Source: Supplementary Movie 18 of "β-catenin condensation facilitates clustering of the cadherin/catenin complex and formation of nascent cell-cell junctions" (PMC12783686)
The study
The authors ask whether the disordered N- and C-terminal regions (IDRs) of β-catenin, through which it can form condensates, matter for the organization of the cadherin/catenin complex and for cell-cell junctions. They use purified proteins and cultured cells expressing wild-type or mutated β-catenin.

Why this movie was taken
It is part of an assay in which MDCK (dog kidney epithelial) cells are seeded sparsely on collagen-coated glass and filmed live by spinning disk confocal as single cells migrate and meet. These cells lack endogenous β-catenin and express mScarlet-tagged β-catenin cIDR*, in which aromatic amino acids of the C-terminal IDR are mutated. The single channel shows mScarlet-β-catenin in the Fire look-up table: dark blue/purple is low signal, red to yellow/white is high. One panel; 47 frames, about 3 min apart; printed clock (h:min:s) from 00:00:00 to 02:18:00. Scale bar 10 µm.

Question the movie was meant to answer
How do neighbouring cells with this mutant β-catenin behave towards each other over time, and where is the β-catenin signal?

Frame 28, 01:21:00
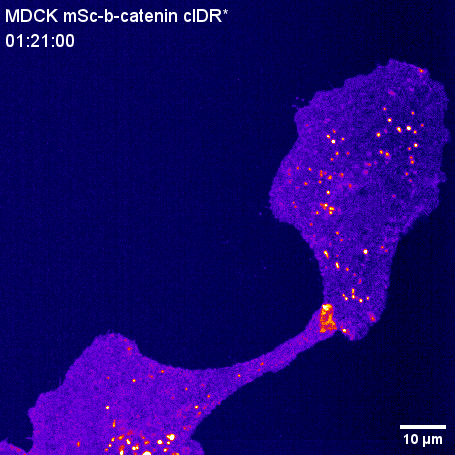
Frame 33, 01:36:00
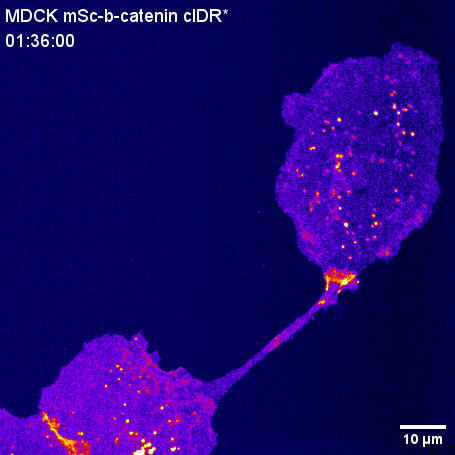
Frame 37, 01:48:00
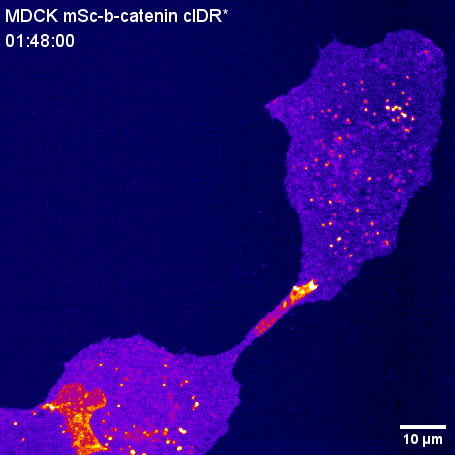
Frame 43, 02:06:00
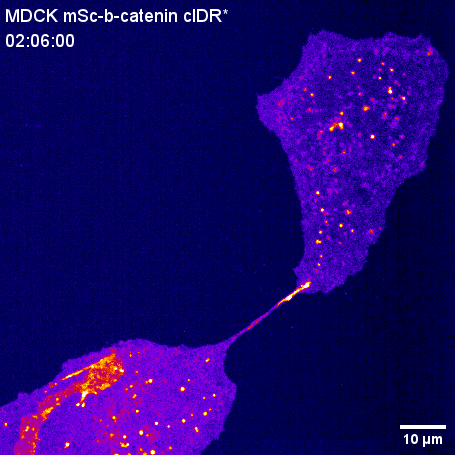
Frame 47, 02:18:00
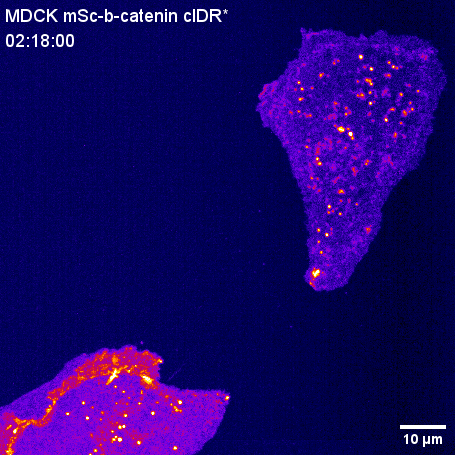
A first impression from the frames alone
A β-catenin-rich swelling appears to move up the arm to the contact, then reverse and run back to the cell body. Frames: a faint enrichment lies mid-arm at 93-96 min, roughly 20 µm from the contact. At 102-105 min a brighter stretch lies directly behind the contact, under 10 µm away. At 108 min it has parted from the contact, and by 114 min the excess signal is at the arm base. The notes describe only the outward leg. Inference: if this is one object, it approached or was overtaken by the contact, gained signal there and then left. That would suggest a shuttling membrane or actin packet that loads cadherin/catenin at the junction. Alternatives are arm shortening that gathers membrane passively, a brief tongue of the upper cell overlapping the arm (which would also roughly double the signal), or two unrelated swellings.

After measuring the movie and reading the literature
Bulge runs to a contact, then back
In one pair of kidney cells joined by a thin arm, a thicker β-catenin-bright stretch of the arm moves up to the cell contact and, a few minutes later, a similar but brighter stretch (possibly the same one) runs back to the cell body, followed by a bright dot.

Two MDCK cells stay joined by a long arm of the lower cell for over an hour before their contact breaks. The first reader thought a β-catenin-rich swelling ran up this arm and then back. The movement is in the pixels, once: 1 arm, 1 pair, 1 of 6 movies looked at. What carries it cannot be tested here, because there is no actin or membrane marker, both cells have the same colour, and frames are 3 min apart.

After inverting the colour table and straightening the arm in each frame, a thick bright stretch with a sharp body-side edge can be followed. Its peak is about 22 µm from the contact at 93 min, then 16.5, 13.5 and 11.5 µm, and it abuts the contact at 105 min. The outward leg is partly an effect of reference: over 96-105 min the arm shortens by 7 µm, and from 99 min the edge stops moving away from the arm base. Only 93-99 min is clear travel. The edge then runs back at about 2 µm/min to 2.6 µm from the base at 111 min. At 114 min a faint patch lights up inside the lower body and fades, and one bright dot follows from the contact into that body at 1.0-1.6 µm/min.

Whose material is it? Overlap of the two cells at 18 min measures 72-78, as bright as the stretch, and at 111 min the signal is raised all the way to the contact, as a tongue of the upper cell would look. Against a tongue, the early stretch is parted from the contact, the later patch is too faint for an upper-cell sheet, and the dot carries on into the lower cell. I favour the lower cell's own arm, at about 60%.

Width rises with brightness, so extra membrane or thickness may account for the signal. Loading at the junction is not shown. A match between contact loss and arm gain at 105-108 min does not hold in neighbouring frames, and the brightest contact pixels may be clipped.

The nearest opened papers describe neuronal actin waves: 2-3 µm/min, a widened shaft, and a tip that pulls back to meet the wave. These go almost only outward, so the return leg is what remains unusual; inward cortical flow or squeezing are ordinary candidates. That both legs are one object is little better than even.

The source text and Fig. 6E report failed extension and breakage, and the figure skips the movement. Five other movies lack a comparable arm. A real, unreported single event, most likely a new setting for known behaviour.

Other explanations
1. Upper-cell tongue over the arm (return leg), about 20%. FOR: the 18-min overlap of sheets of about 22 and 27 gives 72-78, the level of the stretch; f38 signal is continuous from contact to front; the third cell makes sharp-edged overlaps in f34-40. AGAINST: the f32-34 stretch is parted from the contact by dimmer arm; the dot keeps moving into the lower body after the stretch has gone; the f39 patch adds about 7-9 net units where an upper-cell sheet reads about 20; a tongue would have to withdraw 15-20 µm in about one interval.
2. Passive squeezing of membrane and cytoplasm along a tapered arm as tension changes, about 15% for the whole event, higher for the return alone. FOR: arm shortens before the reversal. AGAINST: f32-34 travel occurs while arm length is nearly constant (33.3, 32.2, 31.5 µm); the dot moves steadily while the arm stays 22-25 µm.
3. Two unrelated swellings: this is the remaining 45% on identity of the two legs, and is compatible with any of the above.
4. Imaging artefact alone, under 5%: focus could change brightness but hardly a travelling width step.

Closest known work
Nearest: PMC5741660 (opened): neuronal actin waves, 2.2 µm/min; tip pulled back 15-20 µm to meet the wave, merges and enlarges; myosin II needed for the pull. Same: speed, shortening, merging. Differs: neurons, free tips, mainly outward, no return in the passages read.
PMC4805541 (opened): actin waves at 2-3 µm/min widen the shaft, visible with a membrane marker; nearly exclusively outward.
PMC3946293 (opened): VE-cadherin with β-catenin taken up by the neighbour; possible account of the dot only.
PMC2518865 (abstract in search only): inward particle transport on actin-rich protrusions.
PMC11900186, PMC7018976 (search only): bulging of thin membrane tubes.
PMC12783686: the source.
Left as new: one such swelling in an epithelial contact arm, with a return leg, seen with β-catenin.

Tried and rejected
Fixed-axis kymograph lost the arm at f35-36 because it swings. The automatic packet finder failed in f32 and f39-43 by locking onto the contact shoulder; unused. The saturation count of a check was invalid and is withdrawn. Drift: too few specks. Intensity cannot exclude overlap. Signal bookkeeping is inconsistent outside f36-37 and is not relied on. Five other movies gave no adequate arm. Role of the mutation: not tested.

